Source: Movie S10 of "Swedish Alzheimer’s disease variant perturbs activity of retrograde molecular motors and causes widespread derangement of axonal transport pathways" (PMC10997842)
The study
The authors grow human neurons from H9-derived neural stem cells (about 40 days of differentiation), make them express normal amyloid precursor protein (APP) or APP with the Swedish familial Alzheimer's disease variant (APPswe), and film cargoes moving in living axons.

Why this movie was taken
It belongs to a pair (S9 and S10) on axonal transport of early endosomes, marked by fluorescently tagged Rab5. From the order in the text, this one is most likely the neuron cotransduced with APPswe and EGFP-Rab5; the file has no label, so the condition is not certain. Single panel: one horizontal stretch of a neurite, shown in blue to green, apparently a pseudo-colour intensity scale with brighter spots greener. Spots should be Rab5-positive particles. Which end faces the cell body is not marked. Confocal live imaging, 63x; the methods give 2 frames per second for 30 s or 4 for 60 s, and about 60 distinct frames would fit the first. No clock is printed; the white scale bar's length is not stated.

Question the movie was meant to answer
How do Rab5-positive particles behave along the axon in neurons expressing APPswe: do they move, in which direction, and do they pause or reverse?

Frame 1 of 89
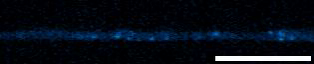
A human neuron's axon carries its early endosomes here, tagged through EGFP-Rab5. Rab5 is a small GTPase: in its GTP-bound form it sits on early endosome membranes and recruits effectors for tethering and fusion, and after GTP hydrolysis it can be extracted back into the cytosol. In other neurons, axonal early endosomes ride microtubules, with dynein pulling them toward the cell body and kinesins toward the tip; opposing motors, tethering or motor detachment produce pauses and reversals. APP is itself endocytosed, and the Swedish variant is cut more readily by BACE1. In other models the resulting β-CTF over-activates Rab5, enlarging endosomes and disturbing retrograde traffic. If this is the APPswe neuron, as seems likely, the movie tests whether that burden changes endosome motion.

At the start, the axon holds Rab5 in two apparent pools: a weak, continuous signal filling the shaft, probably cytosolic Rab5 plus unresolved small vesicles, and several brighter puncta, probably endosomes or tight groups of them. The puncta are unevenly spaced, some clustered with faint stretches between, so cargo is not uniformly distributed. Many barely exceed the diffuse pool, so the dimmest may be noise. One frame cannot separate moving from parked endosomes, and without a marked cell body, anterograde and retrograde cannot be assigned.

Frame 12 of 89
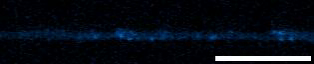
The axon's early endosomes mostly hold their places, while at least one appears to shuttle back and forth over a short distance. Most of the Rab5 puncta and clusters seen at the start recur at nearly the same sites, so these are real, largely parked structures rather than noise.

In the cluster at one end of the segment, a small punctum beside a stationary one disappears as its neighbour brightens sharply. It then re-emerges on the same side, draws away over several frames, pauses, and starts back. The excursion is about a tenth of the scale bar. The diffuse Rab5 signal in the shaft does not rise with the brightening, so it is local to this pair. Because the two separate again, it probably reflects overlap or brief contact rather than lasting fusion.

Such reversals would fit an endosome carrying opposing dynein and kinesin, or one moving on a flexible tether. Two other puncta, midway along, each make one small early shift of about 3% of the scale bar, one toward the cluster and one away from it, then stay put. Opposite shifts rule out drift of the whole axon. No long directed run is evident.

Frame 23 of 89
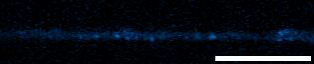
The shuttling early endosome returns to its parked neighbour, completing the round trip, and then probably passes it. The separate punctum disappears as the neighbour brightens sharply for the second time, while the shaft elsewhere stays steady. The bright state lasts only a few frames. The spot then dims and lengthens toward the far side, where signal rises and remains as a second, slanted spot, and no partner re-emerges on the original side.

The repeated pairing of return and brightening supports two Rab5-bearing membranes overlapping at the same site, perhaps held by a tether or stalled on a shared microtubule track. Signal appearing beyond the neighbour as the bright state ends suits the mobile endosome moving past it rather than fusing, though the two are too close to follow individually and exchange of Rab5 between them cannot be excluded.

Midway along the axon, one punctum that had shifted toward the cluster earlier slides about 5% of the scale bar back the other way over several frames and stays there, while its neighbour moves by no more than about 1%. The remaining mid-axon puncta keep their positions. Short, confined motion still dominates over directed transport in this segment.

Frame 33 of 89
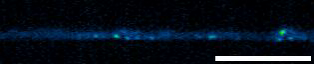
The axon's early endosomes stay parked through this interval, and the cluster near the end of the segment resolves into at least three Rab5 puncta lying side by side across and along the shaft. They keep nearly the same spacing, so the broad patch left after the last encounter was probably several endosomes held close together, not one dispersing membrane. The shaft looks slightly wider here, perhaps a small swelling where organelles collect, though their crowding alone could give that impression.

At the end of the interval the whole axon brightens over a few frames: the diffuse Rab5 in the shaft rises by roughly 40%, at least as much in proportion as the cluster punctum that looks most changed, while the dark surroundings barely change. A shared change in focus or display is therefore likelier than Rab5 recruitment at particular endosomes. This differs from the two earlier brightenings in the cluster, which were confined to one spot and coincided with a moving endosome reaching its neighbour. No endosome makes a directed run.

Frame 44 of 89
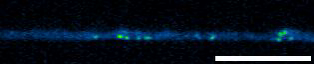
Several of the axon's parked early endosomes make small moves late in this interval. In the group midway along the axon, the brightest Rab5 punctum holds its place, then moves about 4% of the scale bar closer to its neighbour over a few frames. At the far end of the group, a punctum and a dimmer partner beside it close up into a single brighter spot between their former sites, so the far-end punctum has stepped the opposite way. The overlap of two endosomes is enough to explain that brightening. Both moves hold to the end of the interval.

The other puncta between them shift by no more than about 1% of the scale bar, so drift or stretching of the whole axon is unlikely. Axonal microtubules usually share one polarity, so opposite steps would suit brief pulls by dynein on one endosome and kinesin on the other, although recoil of tethers is possible.

In the crowded cluster, the punctum that had brightened lengthens and resolves into two adjacent spots. Overlapping endosomes separating is the simplest explanation; tubulation or fission cannot be excluded. Still no endosome makes a long run.

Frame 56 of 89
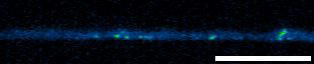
Both early endosomes that stepped toward each other in the mid-axon group now reverse. The group's brightest Rab5 punctum holds its place at first, then slides about 3% of the scale bar away from its neighbour in the second half of the interval, while that neighbour stays put, so axon drift cannot explain it. The move takes about as long as the earlier step and roughly cancels it. It is this endosome's second such return in the movie, which fits a tethered endosome recoiling or brief, alternating pulls by opposing motors.

At the group's far end, the merged spot creeps back about 3% of the scale bar, then lengthens and briefly separates into two peaks close to where the pair sat before. The two endosomes had therefore probably overlapped without fusing, although their signal is dim once they spread out. The punctum just before them edges about 2% toward the cluster.

In the crowded cluster, the separate spots give way to a slanted row across the shaft that persists. Closely packed endosomes probably shifted into line, though a tubular endosome is possible at this resolution. Motion remains confined, with no long run in either direction.

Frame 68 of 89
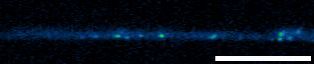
One early endosome makes the clearest directed run so far: the dim spot at the far end of the mid-axon group leaves its neighbour and travels toward the crowded cluster. It covers about 13% of the scale bar without turning back, mostly in unequal advances with near-pauses between them. Neighbouring Rab5 puncta move by 2% or less, so the axon is not drifting. This net movement suits a motor team gaining the upper hand on a microtubule better than diffusion or tether recoil, but whether dynein or kinesin is pulling remains unknown.

The spot starts out elongated, where two endosomes had lain side by side, and becomes compact and brighter as it moves, with no dim partner left at the old site. Two endosomes may therefore be travelling together, though a single one rounding up or coming into focus would look similar. It has gone well past the place where it began the movie's small back-and-forth steps, so a parked endosome can resume transport.

In the crowded cluster, the slanted row breaks back into separate puncta by the end. That favours closely packed endosomes over the single tubular endosome I considered. A faint punctum also becomes visible beyond them, but its arrival path is not.

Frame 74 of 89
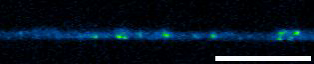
The early endosome that was running toward the crowded cluster nearly pauses, then resumes in the same direction. It is now the brightest Rab5 punctum mid-axon; it barely advances at first, then moves on in two similar steps, covering about 6% of the scale bar and bringing its run so far to nearly a fifth. The puncta on either side of it barely shift, so the axon is not carrying it along. Repeated advance the same way after a pause suits a motor team re-engaging; a run this long is hard to explain by tether slack or recoil.

Farther back in the group, the endosome that has been stepping back and forth moves about 3% toward its neighbour and then returns, while that neighbour edges the opposite way at the end.

In the cluster, the faint punctum noted last time becomes one of the brightest without clearly changing place. The shaft and several distant puncta brighten too, so improved focus or display probably contributes; this punctum's larger rise at first could also reflect an endosome coming into the focal plane or added Rab5-bearing membrane. No arrival or fusion is visible.

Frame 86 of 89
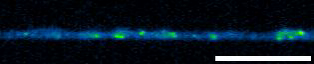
The running early endosome extends its run by about another 8% of the scale bar toward the crowded cluster, mostly in the first half of the interval, then nearly stalls. Its path since it left the mid-axon group now adds up to about 27% of the scale bar in one direction, which favours motor pulling over tether recoil. It dims and leaves a broader patch behind, perhaps because overlapping endosomes have separated, though focus loss could look the same.

Not every endosome moves this way. In the mid-axon group, the former neighbour of the back-and-forth endosome slides a few percent of the scale bar away from the cluster until the two can hardly be separated. In the cluster, the bright end punctum shifts about 4% in the same direction as the run while its partners stay. If axonal microtubules here share one polarity, as is usual, the opposed moves would suit both motor classes, though which is which stays open.

At the opposite end of the segment from the cluster, a dim punctum seems to jump about 7% of the scale bar toward the cluster and then holds; one spot fading as another comes into focus could mimic this. A weak spot in the wider shaft stays at one site. A faint mid-axon punctum brightens and shifts slightly across the shaft, so a focus change or Rab5 gain is likelier than arrival from along the axon.

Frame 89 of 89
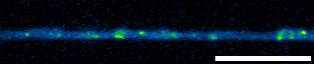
The axon's early endosomes finish the movie almost entirely parked. The mid-axon endosome that ran toward the cluster adds no measurable distance, so its run has ended in a pause, as motor detachment, opposing pulls or tethering would produce. In the crowded cluster, the end punctum may creep another 2% or so of the scale bar in its earlier direction while its partners stay put, but that is near the limit of what can be located. Dimmer signal between the cluster's puncta again suits separate, closely packed endosomes. The weak spot in the wider shaft and the dim punctum near the far end from the cluster both stay within about 2% of their last sites, so neither is being transported now.

Across the movie, Rab5 endosomes mostly pause, some step back and forth, and one makes a sustained but short run toward the cluster. In mouse cortical neurons too, GFP-Rab5 endosomes move mostly over short distances in both directions [PMC4721948], so confined motion is not by itself a sign of APPswe. Without marked polarity or a matched set of axons, this segment cannot show whether APPswe biases direction or increases pausing.

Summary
Early endosomes carrying EGFP-Rab5 are known to travel along axonal microtubules, pulled by dynein and kinesins, and to stop when motors detach, oppose each other or meet a tether. In this axon, stopping dominates. Several Rab5 puncta, including members of a crowded cluster near one end of the segment, stay at nearly the same sites from frame 1 to frame 89. The file holds 60 distinct images, which fits 2 per second for 30 s, though no clock confirms this.

By frame 15, one small endosome has left a parked neighbour in the cluster, by about a tenth of the scale bar, and returned; it then probably passes to the neighbour's other side. A mid-axon endosome steps back and forth by 3–5% of the scale bar several times through the movie. The clearest transport is a single run: one endosome, or two travelling together, leaves the mid-axon group after frame 56 and covers about 27% of the scale bar toward the cluster by frame 81, with brief pauses, before stalling to frame 89. Signal rises in steps late in the movie in the shaft as well as in the puncta, so focus or display probably contributes.

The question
Partly answered. Rab5-positive particles do move, but most stay parked. Pauses are the best-supported behaviour (compare the persistent puncta in frames 1, 23, 56, 74 and 89). Reversal is supported by the round trip within frames 1–15 and by the mid-axon endosome's repeated steps and returns (frames 1–21, 41–53 and 66–74). The one sustained run goes toward the cluster, while smaller moves go both ways, so no bias is established. Anterograde and retrograde cannot be assigned because the cell body is unmarked.

In the companion movie S9, by contrast, one Rab5 particle travels about two and a half scale-bar lengths in one direction; nothing comparable happens here. The two files carry no condition label and show one axon each, and the APPswe condition is inferred from the order in the text, so no effect of the variant can be claimed. Other neurons show a similar range: mostly short, two-way GFP-Rab5 movement in mouse cortical neurons [PMC4721948], and stationary to long, mainly retrograde runs in hippocampal axons [PMC6385319].

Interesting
Endosomes meet and part without clear lasting fusion: the pair at the far end of the mid-axon group merges near frame 42 and shows two peaks again at frame 54, and the cluster's slanted row at frame 56 is separate puncta again by frame 68. The cluster could be a docking or stalling site, perhaps in a small swelling. Confidence in crowding is moderate, in a swelling low. Super-resolution imaging with membrane, microtubule and actin labels would test this.

A parked endosome can resume transport while its neighbours stay within a few percent of their sites, as in frames 56–81. Pausing may therefore be set on each endosome, by motor engagement or tethering, rather than by a block of the whole axon. Confidence is moderate. Two-colour tracking of Rab5 with dynein or kinesin, plus acute motor inhibition, would test it.

A punctum in the cluster brightens almost in place between frames 68 and 72, more than the general rise, and stays visible. It could be gaining Rab5 or membrane, or entering focus. Confidence is low. Fast z-stacks with a second endosomal marker, and FRAP of EGFP-Rab5, would separate these.

